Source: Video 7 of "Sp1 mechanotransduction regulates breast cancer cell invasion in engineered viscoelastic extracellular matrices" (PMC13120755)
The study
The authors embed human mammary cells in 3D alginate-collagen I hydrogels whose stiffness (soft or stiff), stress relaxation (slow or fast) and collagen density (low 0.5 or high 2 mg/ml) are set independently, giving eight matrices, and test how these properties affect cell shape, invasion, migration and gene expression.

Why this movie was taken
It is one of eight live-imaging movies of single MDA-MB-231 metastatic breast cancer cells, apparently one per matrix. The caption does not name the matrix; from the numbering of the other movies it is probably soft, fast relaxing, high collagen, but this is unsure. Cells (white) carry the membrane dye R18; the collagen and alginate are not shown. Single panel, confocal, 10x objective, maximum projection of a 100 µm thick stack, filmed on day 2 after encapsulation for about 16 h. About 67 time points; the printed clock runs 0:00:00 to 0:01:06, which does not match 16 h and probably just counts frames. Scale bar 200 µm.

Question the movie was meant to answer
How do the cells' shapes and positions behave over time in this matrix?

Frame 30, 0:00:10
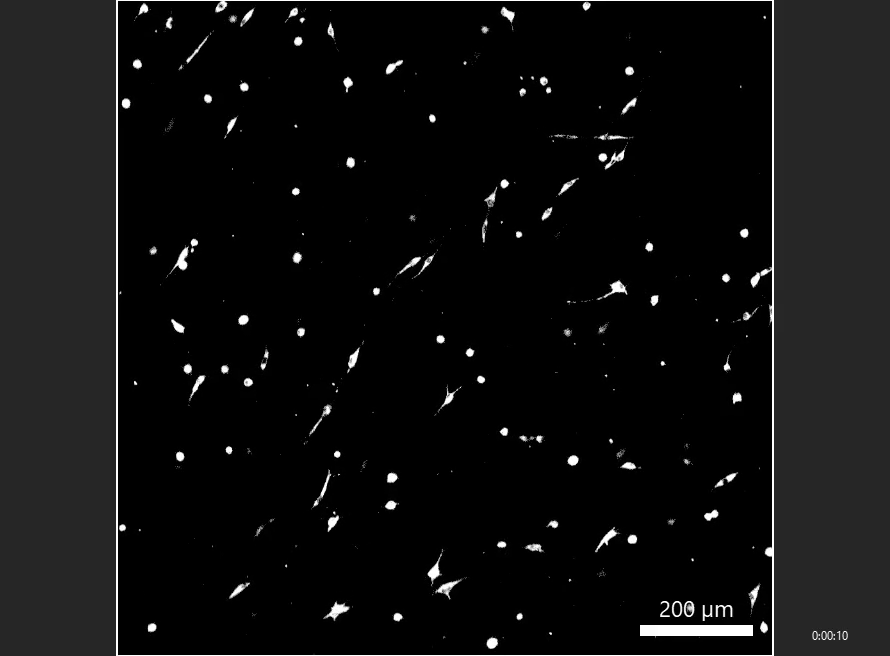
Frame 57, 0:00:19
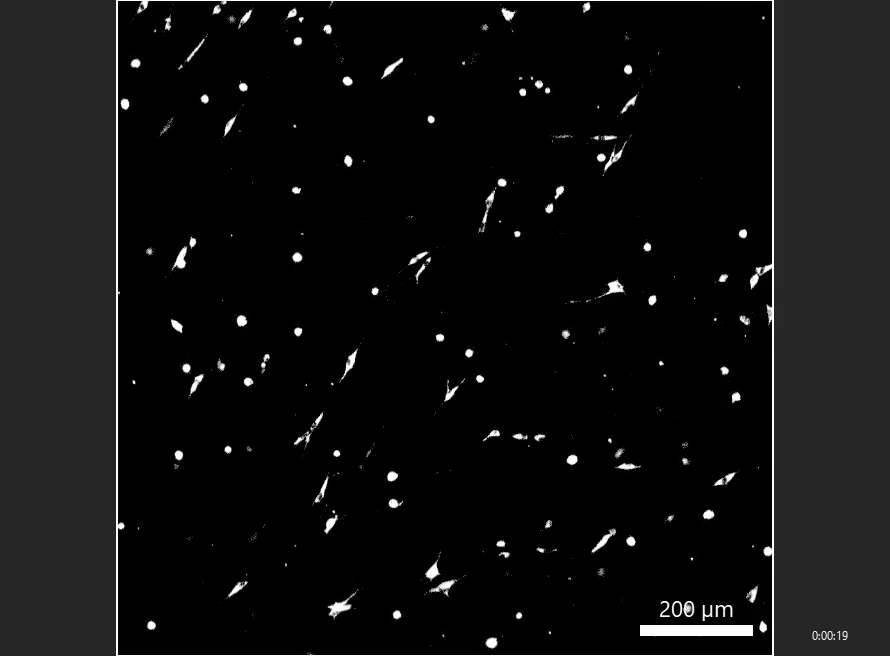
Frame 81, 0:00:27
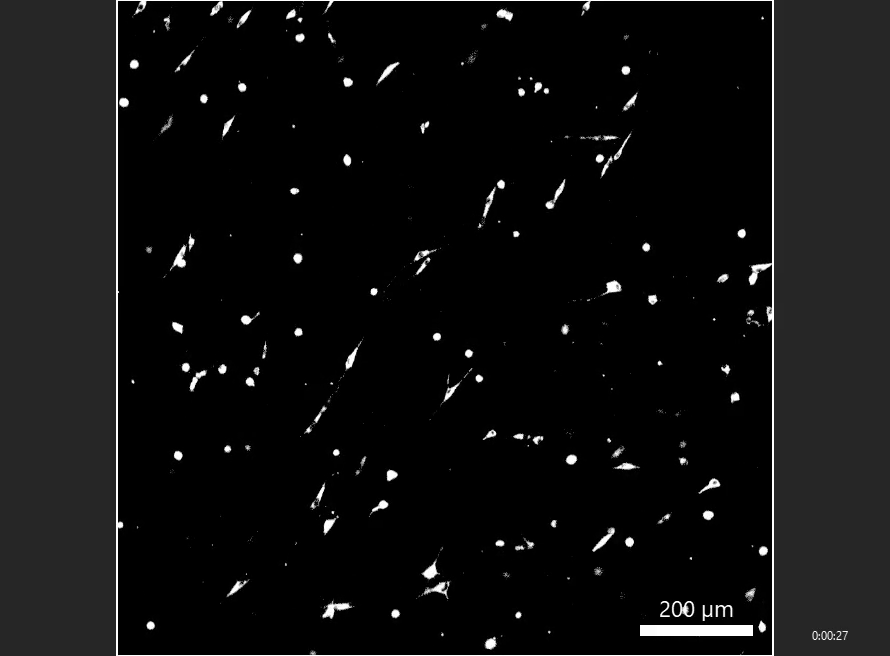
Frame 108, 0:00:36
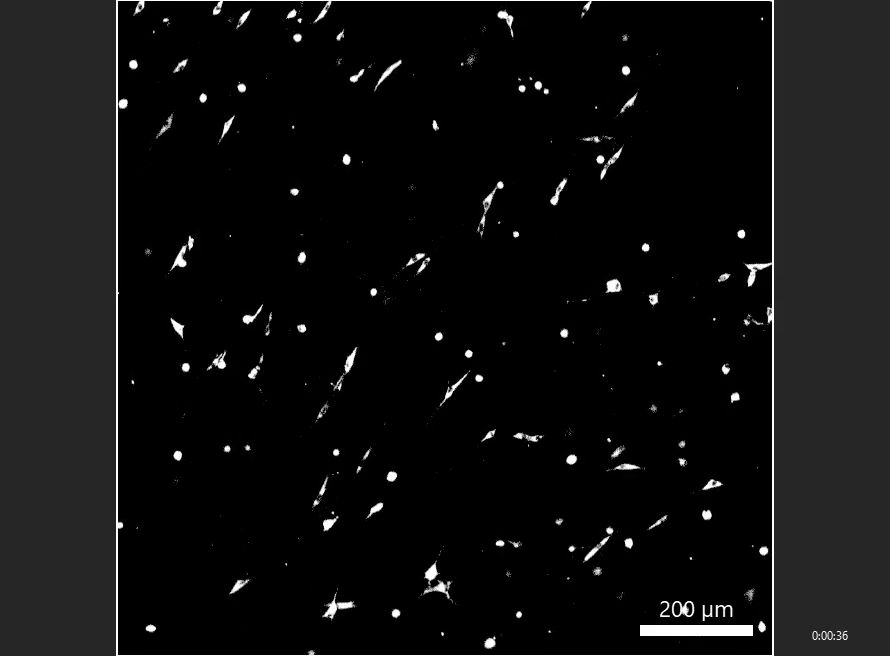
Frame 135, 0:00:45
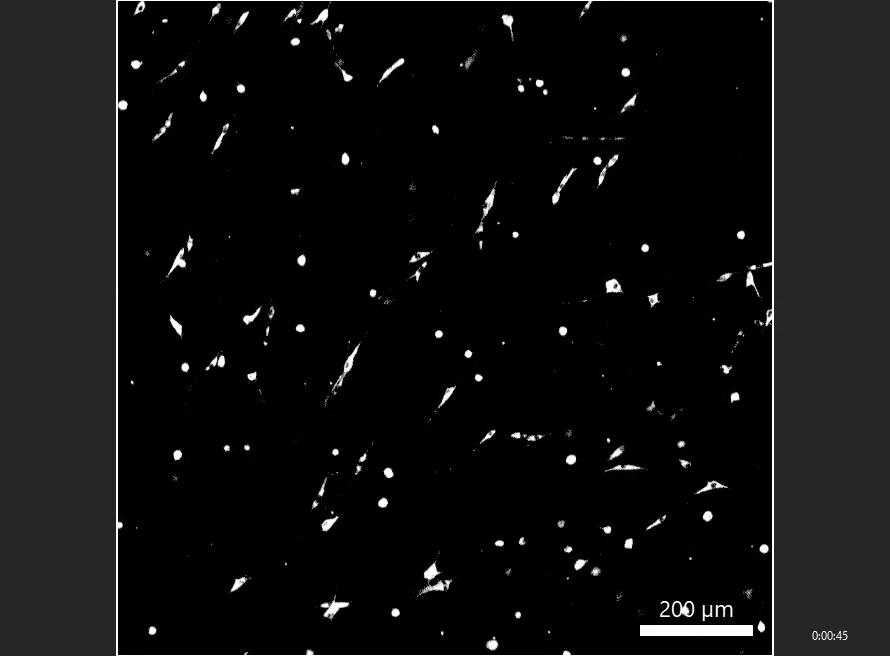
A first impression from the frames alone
A small body shuttles along one line, returns, then goes back out to nearly the same place in a fast jump. Seen: a small body leaves the cluster and by about frame 68 lies tens of micrometres to its side. It stretches at 74 and is back in the cluster at 79–85. At 91 a body of similar size lies at almost the same outer position as at 68, then moves on and stops by about 96–107. Between 85 and 91 (about two time points) it shifts roughly 40 µm by eye. If 67 time points span 16 h, that is a brief burst of several tens of micrometres per hour, far above the rest of this field. The notes describe the separation, the return and the final exit, but not the revisited position or the burst. Inference: a pre-formed low-resistance channel, elastic recoil of an invisible tether, or a motile cytoplast could produce this.

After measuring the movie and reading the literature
Two cells crossing, mistaken for one shuttling
What looked like one small body going out, coming back and shooting out again is more likely two cells that meet and pass each other, seen once in one movie, with the second moving quickly along the line the first had used.

What cannot be done comes first: the test that would settle identity, 3D tracking with a nuclear label, is impossible on a single-channel maximum projection. What follows rests on one event.

The first reader described a single body that leaves a small cluster, returns, and shoots back out to the same place. The positions and speed are right. The single identity is probably wrong.

The movie holds 67 real time points, about 14.5 min apart if it spans 16 h. Two small bodies matter. After they part at tp15-16, the right one (R) crawls about 42 um out to (553,550), then stretches and returns to x=530 by tp26. The left one (L) sits near x=506, turns at tp25 and approaches. They merge at tp28 (file 84-86). At tp30 a body is again at (553,550).

R had grown a thin process to the upper left before contact. Its tip stays put through tp26-28 and lengthens through tp31 on the body that moves up-left. The fast body leaves from the lower blob, on the row L came in on. So passing is the better reading, at about 75%. Several measurements do not support it: step sums are 48 v 52 um, velocity prediction fails for both identities, and at tp27 R overlaps both blobs of tp28 while L overlaps neither, so L must jump about 20 um. A bounce, which would restore the shuttling body, keeps about 20%.

The run itself is real: a 37 um shift from file 85 to 91, with an intermediate position, peaking near 84 um/h, not drift. It is fast but not unique: 6 of 111 tracks exceed 30 um in three steps, some of them tracker errors. A second pair in this movie parts and returns along another line. Automated out-and-back tracks number 13 of 111 here and appear in 4 of 5 other movies. Crossing was not established in any other movie; an automated detector finds the known case but is too unspecific to count with.

The second path lies within 0.6-2.8 um of the first at three positions. Path reuse, a lasting channel and an aligned fibre would all give that; none was tested.

The source passages and Figs 1-3 do not describe this encounter. Walk-past is a known collision outcome (PMC5161303), and MDA-MB-231 are known to leave lasting channels in plastic alginate networks (PMC6175826). This is one ambiguous instance of familiar behaviour.

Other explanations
1) Bounce: R itself turns and goes out again and L takes over the up-left process. About 20%. FOR: R at tp27 overlaps the lower blob by 20 px (26 at another cut), L overlaps neither blob; step cost only 52 v 48 um. AGAINST: the process would have to change owner within one interval while its tip stays within ~1 px. This would restore the reader's single shuttling body.
2) Material exchange or fusion at tp28, so that identity has no simple answer. Few per cent; not testable.
3) Elastic recoil of a tether as the cause of the exit. Unlikely, inferred: 20, 19, 19 um steps over ~45 min, then slowing and later reversal at tp40-42. Stretching at tp23-24 leaves recoil possible for the return.
4) Depth-layer switch. 1-2%: intermediate positions 531, 542, 553, 557, 564 at successive time points.
5) Drift: excluded.
6) Lasting channel: untested; no matrix image. The second path follows the first within 0.6-2.8 um at 3 shared positions, which an aligned fibre would also give.
7) Cytoplast or fragment: not testable without a nuclear label.

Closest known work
PMC5161303 (passages opened), nearest for the encounter: lists outcomes of head-on collisions on lines as reversal, sticking, walk-past and chaining; walk-past 1.6% in neural crest experiments. Same: two cells meet on a line and pass. Differs: 2D stripes, other cells, a model. 
PMC6175826 (passages opened), nearest for the gel: MDA-MB-231 in plastic alginate networks show protrusion-retraction cycles and leave lasting channels 2-3 um wide and sometimes >50 um long. Same: cell line, alginate-based gel, possible path reuse. Differs: rBM, labelled matrix, no two-cell crossing in passages read. 
Left as new: only a single unresolved instance in an alginate-collagen gel.
Not opened (search results only): PMC3773336, PMC9110550, PMC7985374.

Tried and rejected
Identity by nearest neighbour and constant velocity: not decisive. Identity by pixel overlap: not decisive, and leans partly against passing (R overlaps both blobs, L neither). Identity by area and brightness: bodies too alike. Drift: rejected. Merge-split detector: finds the known case but 47 hits over 6 movies, many repeated at one spot and unaudited, so it is not used as a count of crossings. Fast-run scan repeated at a fixed scale with Video 2 added; contains linking errors. Literature searches for 1D collisions of breast cancer cells: no closer match found.

